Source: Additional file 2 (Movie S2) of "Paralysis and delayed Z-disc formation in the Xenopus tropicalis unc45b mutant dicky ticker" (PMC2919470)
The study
The authors characterise dit, a mutation found in a forward genetic screen for developmental defects in the frog Xenopus tropicalis. They map the mutation and examine how skeletal muscle, made from the somites along the flank and tail, is assembled in mutant embryos.

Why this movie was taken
It is part of the first description of the mutant, comparing the behaviour of whole living tadpoles. One wild-type tadpole (top) and one dit mutant tadpole (bottom), both at stage 40, are filmed together in a single colour view against a blue background. There are no fluorescent markers; colours are those of the animals and background. The text mentions vigorous stimulation of mutants, but does not say how it was done or at what point in this movie. No clock or scale bar is visible in the frames supplied, and no frame interval or playback speed is given.

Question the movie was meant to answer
How do wild-type and dit tadpoles compare in their movement, including any response to stimulation?

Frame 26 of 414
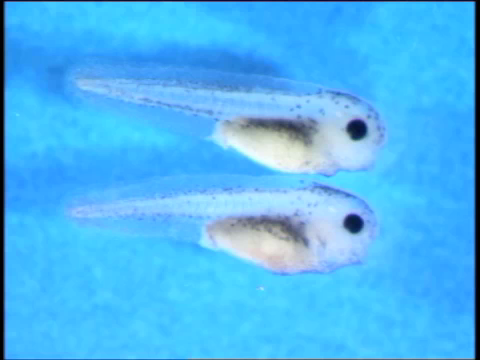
A tadpole swims by bending its trunk and tail with blocks of segmented muscle, the myotomes, which form from the somites on both sides of the notochord. In Xenopus tadpoles generally, touch excites sensory neurons in the skin. These drive hindbrain and spinal circuits, and motor neurons then release acetylcholine onto the left and right myotomes in alternation. Each muscle fibre shortens as myosin pulls on actin within ordered sarcomeres, while the notochord resists shortening, so contraction becomes bending. Failure at any step, from sensing to sarcomere assembly, could abolish movement, so behaviour alone cannot identify the fault.

Both animals are now at rest, lying on their sides with straight tails, which is normal for tadpoles of this age between swimming bouts. The mutant's stillness is therefore not yet evidence of paralysis. Its body plan is largely intact, with a pigmented eye, melanophores, a yolky gut, a tail fin and faint segment boundaries along the flank, so gross patterning and segmentation have proceeded. Pinkish tissue low on its belly, absent from the wild type, may be pooled blood, which would point to poor circulation, though one frame cannot show that. The test is whether each animal bends when stimulated.

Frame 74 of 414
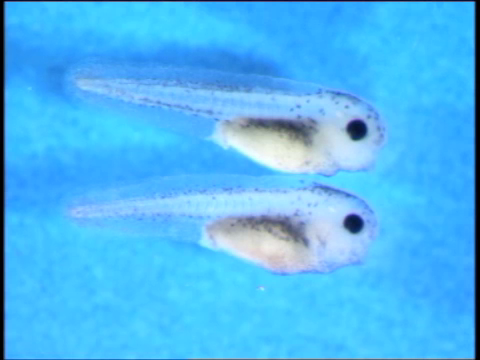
The wild type's heart beats while its swimming muscle rests. A small patch behind the throat, where the heart lies, brightens and darkens about once every 17 frames, and the head rocks very slightly at the same rhythm. No patch in the mutant's chest pulses in this way, although weak movement could be lost at this scale. The paper's companion movie, which films the hearts closer up and is described as showing no heartbeat in dit, shows the same contrast: a regular beat in the wild type and no rhythm in the mutant. The pinkish tissue in the mutant's belly stays where it was, which fits pooled blood but does not establish it.

Neither tadpole swims or twitches. Both keep straight tails, with heads and bellies in place, so behaviour cannot yet tell them apart. In Xenopus tadpoles generally, the swimming circuit stays silent for long periods without sensory drive, and the wild type is probably in that state. The mutant could be resting in the same way, or its muscle could be unable to shorten. A silent heart beside still myotomes would favour a fault shared by both muscles, but no stimulus has been given, so this is only an unstimulated baseline.

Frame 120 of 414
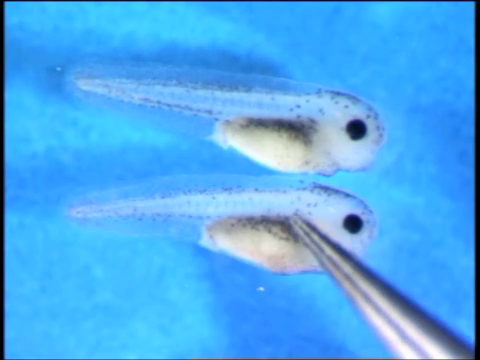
The mutant shows no bending as the first stimulus approaches: its trunk and tail stay straight while forceps enter the water and the tips come to lie over its flank, just behind the head. The skin there is supplied by Rohon-Beard neurons. In Xenopus tadpoles generally, a touch makes the animal flex to the left or right, unpredictably, and then swim off (PMC8699619), usually within a fraction of a second. The tips sharpen to nearly the same focus as the animal, so they are close to the skin or on it, but no dent or push proves contact. The lack of response is therefore suggestive of a motor failure, not yet proof.

The mutant's head and eye look briefly narrowed and shifted as the forceps break the surface. This is refraction by the disturbed water, since marks on the dish and the wild type shift too, and everything returns to its place afterwards. The wild type also stays still, so water movement alone did not start its swimming circuit. It has not been touched, and still has to show what a normal response looks like here.

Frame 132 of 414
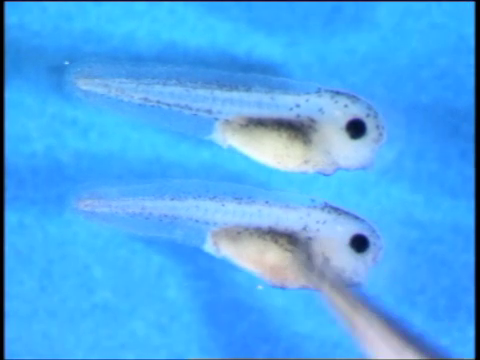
The mutant is now clearly being touched and pushed, and it does not answer with a bend. As the forceps press on its flank and then closer to its back, the head shifts ventrally and the tail tip swings the opposite way, so the animal pivots as one piece with its axis shape almost unchanged. That is passive displacement. Because the animal lies on its side, a left-right flexion would carry the tail toward or away from the lens, and so out of focus; instead the melanophores and myotome boundaries along the tail stay fairly sharp. Swimming would carry the animal off, but it stays where it was left as the forceps pull back. The turgid notochord probably holds the axis straight, needing no muscle activity.

This settles the earlier doubt about contact and strengthens the case for a motor defect, although a very brief, weak twitch could be missed. Skin sensation, the swimming circuit, neuromuscular transmission and the sarcomeres all remain possible sites of failure. The untouched wild type is still at rest, so the matching control response is yet to come.

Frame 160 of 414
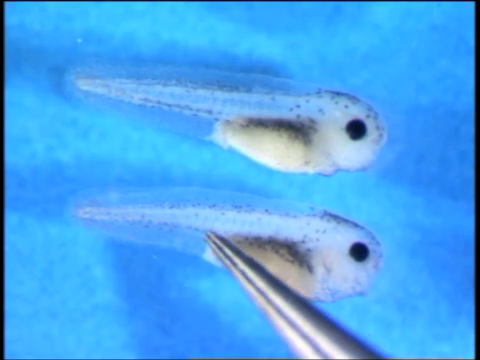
The mutant's trunk muscle still gives no visible answer to a second, longer bout of prodding. While the forceps rest on its flank behind the head, the head is pushed ventrally and the tail tip swings dorsally. The animal then swings back while the tips stay over the same spot, probably as their pressure eases, and ends slightly displaced. Head and tail moving in opposite senses about the contact point fits a stiff body being levered. The tail softens for only about a frame during the return and is then sharp again, so a small left-right twitch could hide there but no flexion is held and no beat follows.

The tips have now moved to the base of the tail, near the vent, though contact there is not yet certain. In Xenopus generally, Rohon-Beard neurons innervate skin along the trunk and tail, so a second site tests whether the first patch was simply insensitive. No bend has followed so far.

Repeated failure makes a chance resting state less likely, but cannot separate nerve from muscle. The wild type remains still and untouched.

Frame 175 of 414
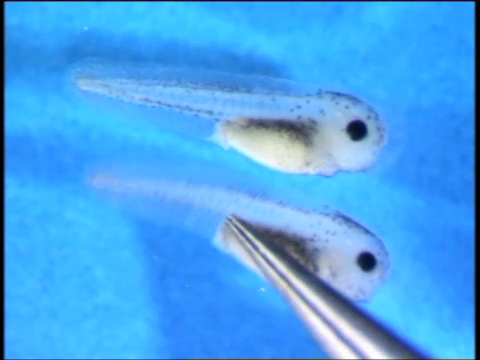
The mutant's tail now moves a lot, but the movement follows the forceps rather than a swimming rhythm. Pressing near the vent and rear gut confirms contact at this second site. The tail swings dorsally and blurs, sharpens again as the tips shift, then blurs and swings further with the next push, while the head tips ventrally and the body slides slightly headward. The blur increases toward the tail tip and the body's visible length barely changes, so the likeliest reading is that the tail is being levered out of the focal plane as a stiff rod.

Because the animal lies on its side, left-right flexion would also carry the tail toward or away from the lens, so a weak contraction could hide in this blur. However, the blur comes and goes with each push, and no alternating beat or escape follows. Insensitivity confined to the first patch is now less likely. The wild type stays at rest.

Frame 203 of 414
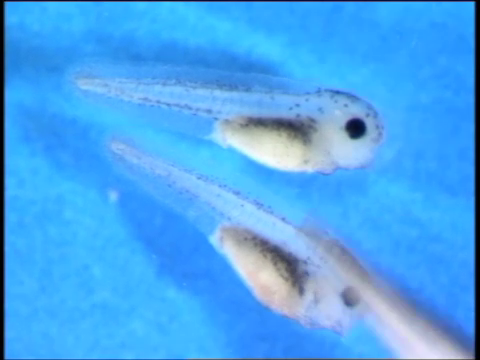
The mutant's myotomes again produce no visible swimming or escape, even though prodding has now spread forward from the vent to the flank just behind the head. The tail comes back into focus while the tips still rest near the vent. It then holds its new angle once they leave, as expected of a stiff rod set down, with no rhythmic beat. A faster, blurred shove then drives the head ventrally and the tail tip dorsally. Belly and tail turn by similar amounts about the hind gut, so the whole animal is being rotated passively around its notochord-stiffened axis.

At the end the forceps are a moving blur across the back of the head while the animal holds its place, so they are probably lifting away rather than pressing there, and the trigeminal neurons that supply head skin in Xenopus generally have not been fairly tested. Rohon-Beard fields at both vent and flank have now been pushed without evoking swimming, which makes a local sensory gap less likely. Motor circuit, synapse and sarcomere remain candidates, and the blur could hide a twitch. The wild type stays at rest, still without a direct touch for comparison.

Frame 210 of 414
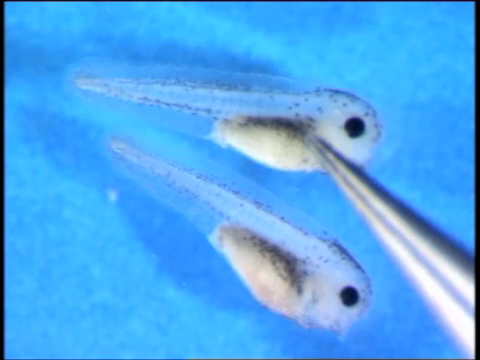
The wild type's motor system is now about to be tested, but its myotomes have not yet contracted visibly. The forceps reach its ventral edge behind the head, then advance over the flank at the front of the gut, while its trunk and tail keep their resting posture. The slight shift of its image is refraction at the disturbed water surface, because it begins before the tips arrive and its tail and the dish around it shift too. The tips look sharp, so they are near the skin, but nothing dents; the touch receptors probably have not been excited enough to start the circuit.

The mutant, now released, stays exactly where it was left. In Xenopus tadpoles generally, a brief touch can start swimming that outlasts the stimulus, because hindbrain and spinal neurons sustain the rhythm; no such after-response appears here.

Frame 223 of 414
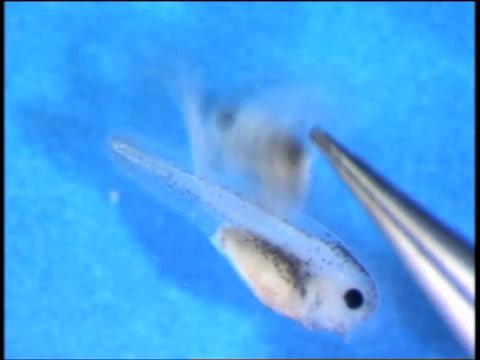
The wild type now turns touch into a powerful muscle response. The tips have lain over its front flank for more than ten frames when its head shifts ventrally and forward by barely more than the rippling background, so any nudge is very light. In the next frame the head flicks dorsally and blurs while gut and tail are still nearly in place, and a frame later the whole body blurs, leaves its resting place and reorients. A dark spot, probably the eye, now lies toward where the tail had been, so the animal has probably coiled or spun round. The tips have hardly moved, so a shove cannot explain this; the myotomes must have supplied the force. In Xenopus tadpoles generally, touch excites sensory pathways to both sides of the hindbrain, the first flexion can go to either side, and swimming follows (PMC8699619). The delay is also long and variable (PMC6292811), so the moment of effective contact cannot be fixed here. The blur hides which side contracted first and whether a rhythm has begun.

This is the missing control: a light touch suffices here, whereas repeated pushing failed in the mutant. The mutant's slight drift looks passive, with its outline unchanged. Its deficit is therefore real, but could still lie in nerve, synapse or muscle.

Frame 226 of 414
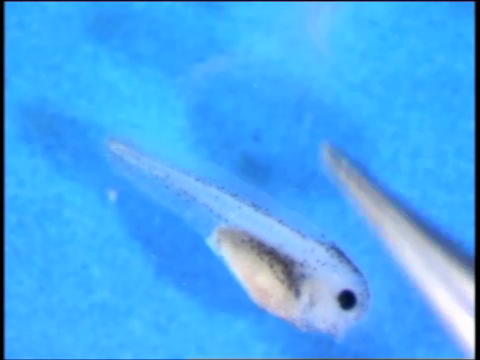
The wild type turns its first contraction into propulsion. Its blurred body straightens into a streak, turns again and travels dorsally. The yolky trunk then reaches the edge of the field with the tail trailing, and a frame later only a faint trace remains. The forceps stay nearly still until it is almost gone, so its own myotomes drove the escape and kept working after the touch. As the animal leaves, the tail's blur splits into two curved arms that enclose a clear space, which fits sweeps to both sides, though blended video frames could look similar. In Xenopus tadpoles generally, excitatory interneurons sustain such swimming while crossed glycinergic inhibition makes the two sides alternate. That is probably operating here, but the beat is too fast to resolve.

The mutant's head appears to shift a little toward its tail with its outline unchanged. Much of this is probably the rippling surface bending the view, since the empty dish shifts in the same sense, with perhaps some push from the swimmer's wake. Even with that disturbance it does not swim. The contrast is now sharp, but still does not separate nerve, synapse and muscle.

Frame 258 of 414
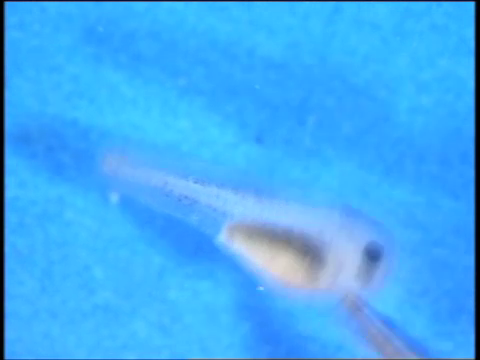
The mutant's head is now driven dorsally, but the force comes from the forceps rather than its myotomes. It first lies motionless while the tips pass over its head and wait just below the throat; only when they push up against the underside of the head does it move. The head and gut swing dorsally and blur, the tail tip shifts slightly ventrally, and the mid-tail melanophores stay fairly sharp, which marks the pivot of a stiff body being levered. Myotomes bend a tadpole left and right, so this dorsal swing away from the push is not the expected flexion, though blur could hide a small twitch.

The head is now clearly stimulated, probably exciting trigeminal neurons. In Xenopus tadpoles generally, however, pressure on the cement gland inhibits swimming through hindbrain GABAergic neurons, so silence after contact this close to it is weaker evidence than the flank tests. The wild type has not returned to view.

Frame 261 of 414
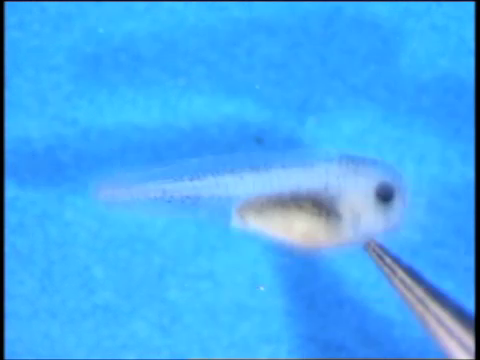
The mutant's body still moves only when, and as far as, the forceps move it. After the first upward push, the animal stops with the tips resting under its throat, and its eye and melanophores turn sharp, with no twitch carrying on into the pause. When the forceps push again, the head blurs and swings further dorsally while the tail tip dips ventrally, so the body rotates about a point along the tail with little change in shape. This stop-and-go coupling is what a passive body in water should show: drag halts it soon after the push ends, and the notochord probably carries the force along the axis. The wild type's contraction, by contrast, outlasted its light touch.

Repeated contact under the head therefore evokes no visible flexion or swimming, although inhibition through the nearby cement gland pathway remains a caveat. A weak left-right contraction could still be hidden in the blurred frames, and nerve, synapse and muscle remain unseparated.

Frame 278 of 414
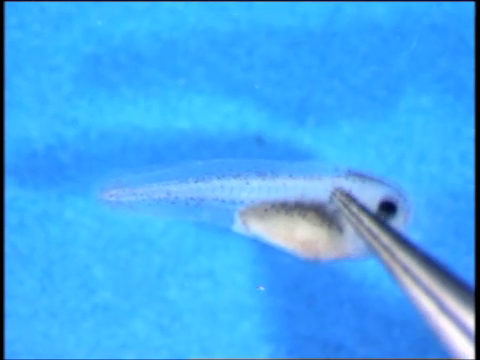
The mutant's motor system also stays silent at a site comparable to the one where a nudge launched the wild type. The forceps first withdraw from the throat, and the animal stays where they left it, with no delayed swimming. The tips then return over the flank, just behind the head and at the front of the gut, and rest there while the eye and tail melanophores stay sharp. A left-right flexion would have carried the tail out of focus, so even a modest contraction is unlikely during this pause.

When the forceps then press, the head blurs slightly and is driven ventrally while the tail tip rises only a little, partly reversing the earlier rotation: passive levering again. Because this contact is away from the cement gland, inhibition through that pathway is a less likely explanation for the silence. Faint myotome boundaries remain visible along the tail, so segmented muscle blocks are present but produce no visible bend. Whether they lack nerve input or cannot shorten is still unresolved.

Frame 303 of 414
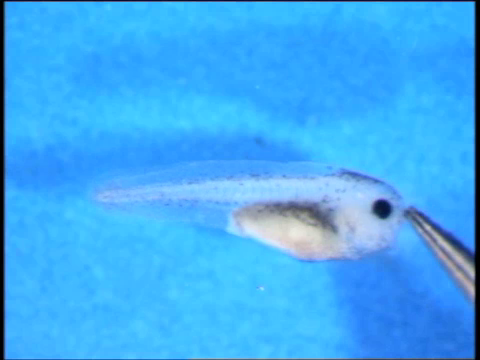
The mutant's swimming system still gives no visible response, now even to a push on the snout. The forceps first shift to the front of the gut, where the head and trunk soften briefly as if pressed slightly out of focus, then sharpen in nearly the same place. A small twitch could hide in that blur, but no stroke or displacement follows. The tips then withdraw and settle at the front of the head, and only when they press there does the animal slide tailward.

Eye, vent and tail tip move back by similar amounts, so the body neither bends nor shortens measurably. The notochord, which resists compression along its length, probably transmits the push to the tail.

In Xenopus tadpoles generally, trigeminal touch neurons supply this skin and can trigger swimming. Sustained pressure on head skin, however, can excite other trigeminal neurons that recruit inhibitory hindbrain cells and stop it, as when the head bumps into a support (PMC8699619). Silence to a snout push is therefore weaker evidence than silence to the flank tests, even though the contact is at eye level and away from the cement gland. Together, head and flank make a local sensory gap less likely, but not a general failure of nerve, synapse or muscle.

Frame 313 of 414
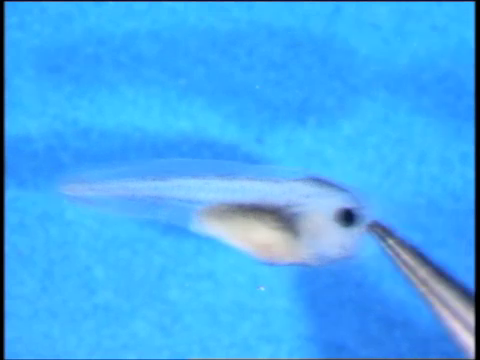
The mutant's myotomes again give no visible answer to touch on the snout, even after time to respond. The first push slides the animal tailward. The forceps then draw back, and for about six frames head and tail stay where they were left, with the eye and flank melanophores sharp. A flexion starting in that pause would have been seen. The wild type's delay cannot be timed closely, because the tips lay over it for more than ten frames before it moved, so a slow response is not excluded by this pause alone.

A second, faster push drives the mutant tailward again. The eye and melanophores smear along the body axis, and eye and tail tip move back by nearly the same distance, so the whole animal is being carried without coiling. The turgid notochord probably keeps it from buckling, though the blur could hide a small twitch.

The nearly constant length also argues against both flanks contracting strongly together and cancelling a bend. The muscle is either not activated or unable to produce useful force, and behaviour alone still cannot say which.

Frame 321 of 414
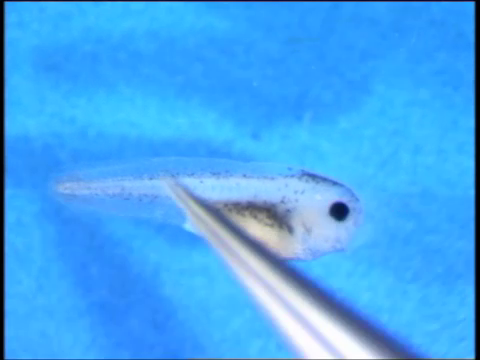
The mutant again falls still as soon as the push ends. The snout shove stops with the animal slightly tailward, and its eye and tail melanophores sharpen at once and hold their place while the forceps draw back, so no flexion or delayed swimming follows. A bend would have carried the tail out of focus, so only a brief or very small twitch could have been missed.

The forceps then sweep across below the belly toward the tail base. The head seems to drift slightly dorsally and tailward, but the dish around it shifts the same way by a similar amount, so this is mostly the rippling water surface and not myotome shortening. The tips now lie over the myotomes just behind the vent, but contact is not yet shown.

In hatchling Xenopus generally, a firm poke can also set off an impulse that spreads from skin cell to skin cell and starts swimming through trigeminal neurons. If that route persists at this stage, a patchy loss of touch neurons explains the silence even less well, though nerve, synapse and muscle remain unseparated.

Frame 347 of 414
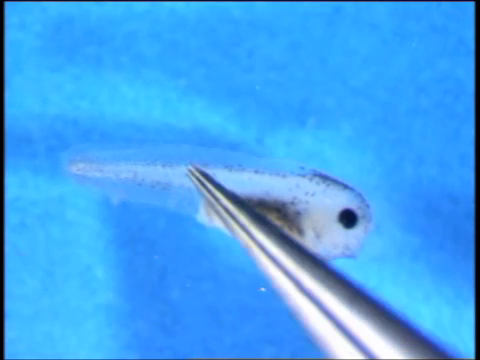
The mutant's tail base is now pushed directly, and its myotomes still produce no flexion or swimming. The tips cross the tail, lift away and settle at its ventral edge behind the gut, then press there through several sharp frames while the animal barely moves.

With the tips still at that edge, the tail blurs toward its tip for one frame and then sits markedly further dorsal and sharp, while the head moves only slightly ventrally and headward and the dish does not move. Head-to-tail length is nearly unchanged and the gut turns in the same sense, which fits the notochord-stiffened body being levered about a point near the head. The tail is carried out of focus only during the movement, as a lift or tilt by the forceps would do; a small left-right twitch could hide in that one frame, but none is held and no beat follows.

The tail keeps its new angle as the tips slide back over the myotomes, with contact there uncertain. Prodding cannot show whether these fibres could contract; direct electrical stimulation of the muscle would bypass nerve and synapse.

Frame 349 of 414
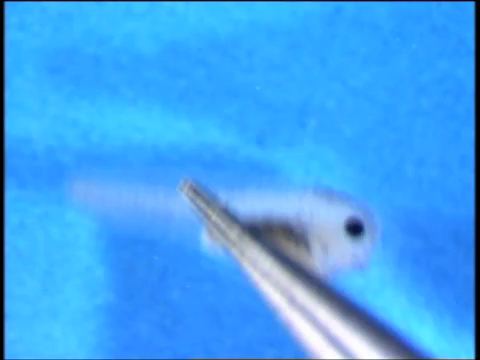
The mutant's tail myotomes are now being pushed directly, and the body still moves only as the forceps move it. As the tips bear down at the tail base and shift slightly ventrally, the tail moves ventrally with them, partly undoing its last dorsal swing, while the head moves less, ventrally and a little headward. Melanophores on the tail and then the back blur out, the eye less so, although a nearby speck stays sharp. The animal has therefore probably been pressed or tilted in depth, with the tail moving furthest. Its straight outline and nearly unchanged length fit levering along a notochord-stiffened axis.

Contact at this site, uncertain before, is now convincing. A left-right contraction would also carry the tail out of focus, so a weak twitch cannot be excluded; however, the movement coincides with the push, and no coil or escape like the wild type's appears within these two frames. Whether anything follows release remains to be seen.

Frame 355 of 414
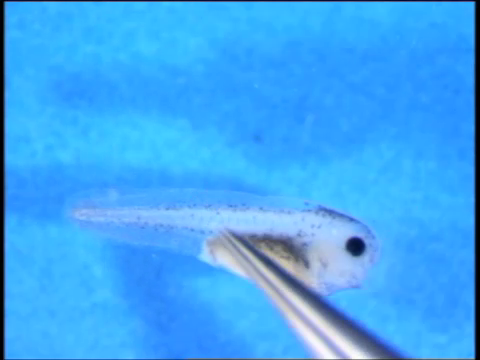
The mutant's myotomes give no visible answer to the direct push on the tail base, which settles what follows release. The push carries the whole animal ventrally. The tail regains focus first while the head is still blurred and moving, then the head stops a frame later. Tail tip and eye are displaced by similar amounts, so the body is shifted almost as one piece rather than curved. For about five frames afterwards the tail melanophores stay sharp and the tail holds its place. That is long enough to show that no flexion carries on after the push, though too short to exclude a slow response.

The head alone seems to creep back dorsally and tailward as the forceps retract towards the gut. The dish beside it shifts in the same direction, so most of this is the water surface changing as the forceps move, with perhaps a little release of the pressed body, and it need not involve contraction.

The brief defocus therefore came and went with the push, making a hidden flexion there less likely. The straight tail and faint myotome boundaries show no gross damage, but nerve, synapse and muscle remain unseparated.

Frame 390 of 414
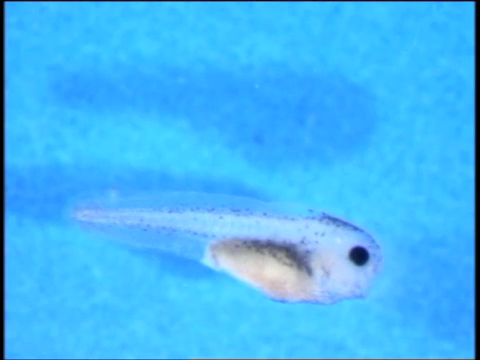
The mutant's motor system stays silent through another touch on the front flank and after release, when any outlasting swimming should show. As the forceps rest where gut meets head, the head and back soften and the head tips slightly ventrally while the tail tip barely moves, which again fits levering of a stiff body. As the forceps pull out through the surface, the whole view shifts, dish included, and then jumps back, with one frame showing a doubled eye. This is refraction, not movement: the head comes back almost exactly to where the push had left it. Once the forceps are gone, the animal holds its place for about twelve frames, in sharp focus for most of them. What is probably its own shadow also keeps its shape, giving an oblique check on left-right bending that the camera sees poorly.

This longer quiet period makes a delayed response unlikely, though a brief twitch during contact could be missed. The pinkish belly tissue persists, but still cannot be identified as pooled blood. With faint myotome boundaries intact, the muscle blocks are there without useful contraction; whether activation or sarcomere assembly fails needs muscle staining or direct stimulation.

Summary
A tadpole escapes touch when skin sensory neurons excite hindbrain and spinal circuits, motor neurons activate the left and right myotomes, and sarcomere shortening bends the notochord-stiffened body. Both animals rested without visible twitches through frame 74, so stillness alone did not distinguish them. The wild type's heart already did: it pulsed about once every 17 frames, while no pulse could be found in the mutant's chest. From about frames 120 to 203, forceps pushed the mutant's flank and vent region. Its body pivoted or tilted with the forceps and stayed where it was left, without visible swimming.

The forceps came to lie over the wild type's flank by frame 210, touching it lightly at most. At frame 222 its head flicked, at 223 the whole body blurred and reoriented, and by 226 it had all but swum out of view. The forceps hardly moved, so its own muscle supplied the force.

The mutant was then pushed under the throat (frames 258–261), on the flank (278), snout (303–313) and tail base (340–349), and on the flank again before 390. It moved with the forceps each time and lay still after the last release, to the end of the movie at frame 414. Several small drifts of its head were shared by the dish and are refraction at the disturbed water surface. Its myotomes never produced a visible escape.

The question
The movie answers the behavioural question clearly for these two animals. The wild type converted one light touch into vigorous swimming (frames 222–226), whereas the mutant showed no visible spontaneous or evoked swimming despite repeated pushes at several sites (120–203 and 258–390). The best evidence is the sharp, unpushed pauses, above all the one of more than thirty frames after the last release. The shorter pauses (five or six frames before 313 and by 355) are weaker, because the tips lay over the wild type for more than ten frames before it moved, so its delay is not known.

"Completely paralysed" would go slightly too far: blur or bending toward the lens could hide a weak twitch. The behaviour alone does not locate the fault in nerve, synapse or muscle, and one animal of each genotype cannot show how consistent the phenotype is.

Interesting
1. The mutant appears to lack a heartbeat as well as swimming. The rhythm seen at the wild type's heart before stimulation has no counterpart in the mutant, and the paper's companion movie of the hearts shows the same difference. An embryonic heart beats without nerve drive, so failure of both muscles points to contraction itself more than to the swimming circuit. The pinkish area low on the mutant's belly (frames 26 and 390) could then be pooled blood, though differences in yolk or gut remain possible. Confidence is high for the heart difference, given both movies, and low for the belly. Haemoglobin staining would test the latter.

2. The mutant's trunk and tail remain straight, with faint myotome boundaries, despite the lack of useful movement. Segmentation and notochord stiffness therefore probably need little normal muscle activity. Later work reports that thick filaments fail to form in dit because of a mutation in the myosin co-chaperone unc45b, and that Z-disc maturation is delayed, as it also is when contraction is blocked with drugs (PMC4676352). That fits intact muscle blocks with no useful contraction, but this movie shows nothing of the sarcomeres. Confidence is high for gross form.

3. Silence at head, flank and tail makes a local sensory gap unlikely, although pressure on head skin can itself inhibit swimming in Xenopus (PMC8699619), so the flank and tail tests carry the most weight. Confidence is moderate. Motor-nerve recordings during touch, then direct electrical stimulation of muscle, would show whether the circuit still fires while the fibres cannot shorten.

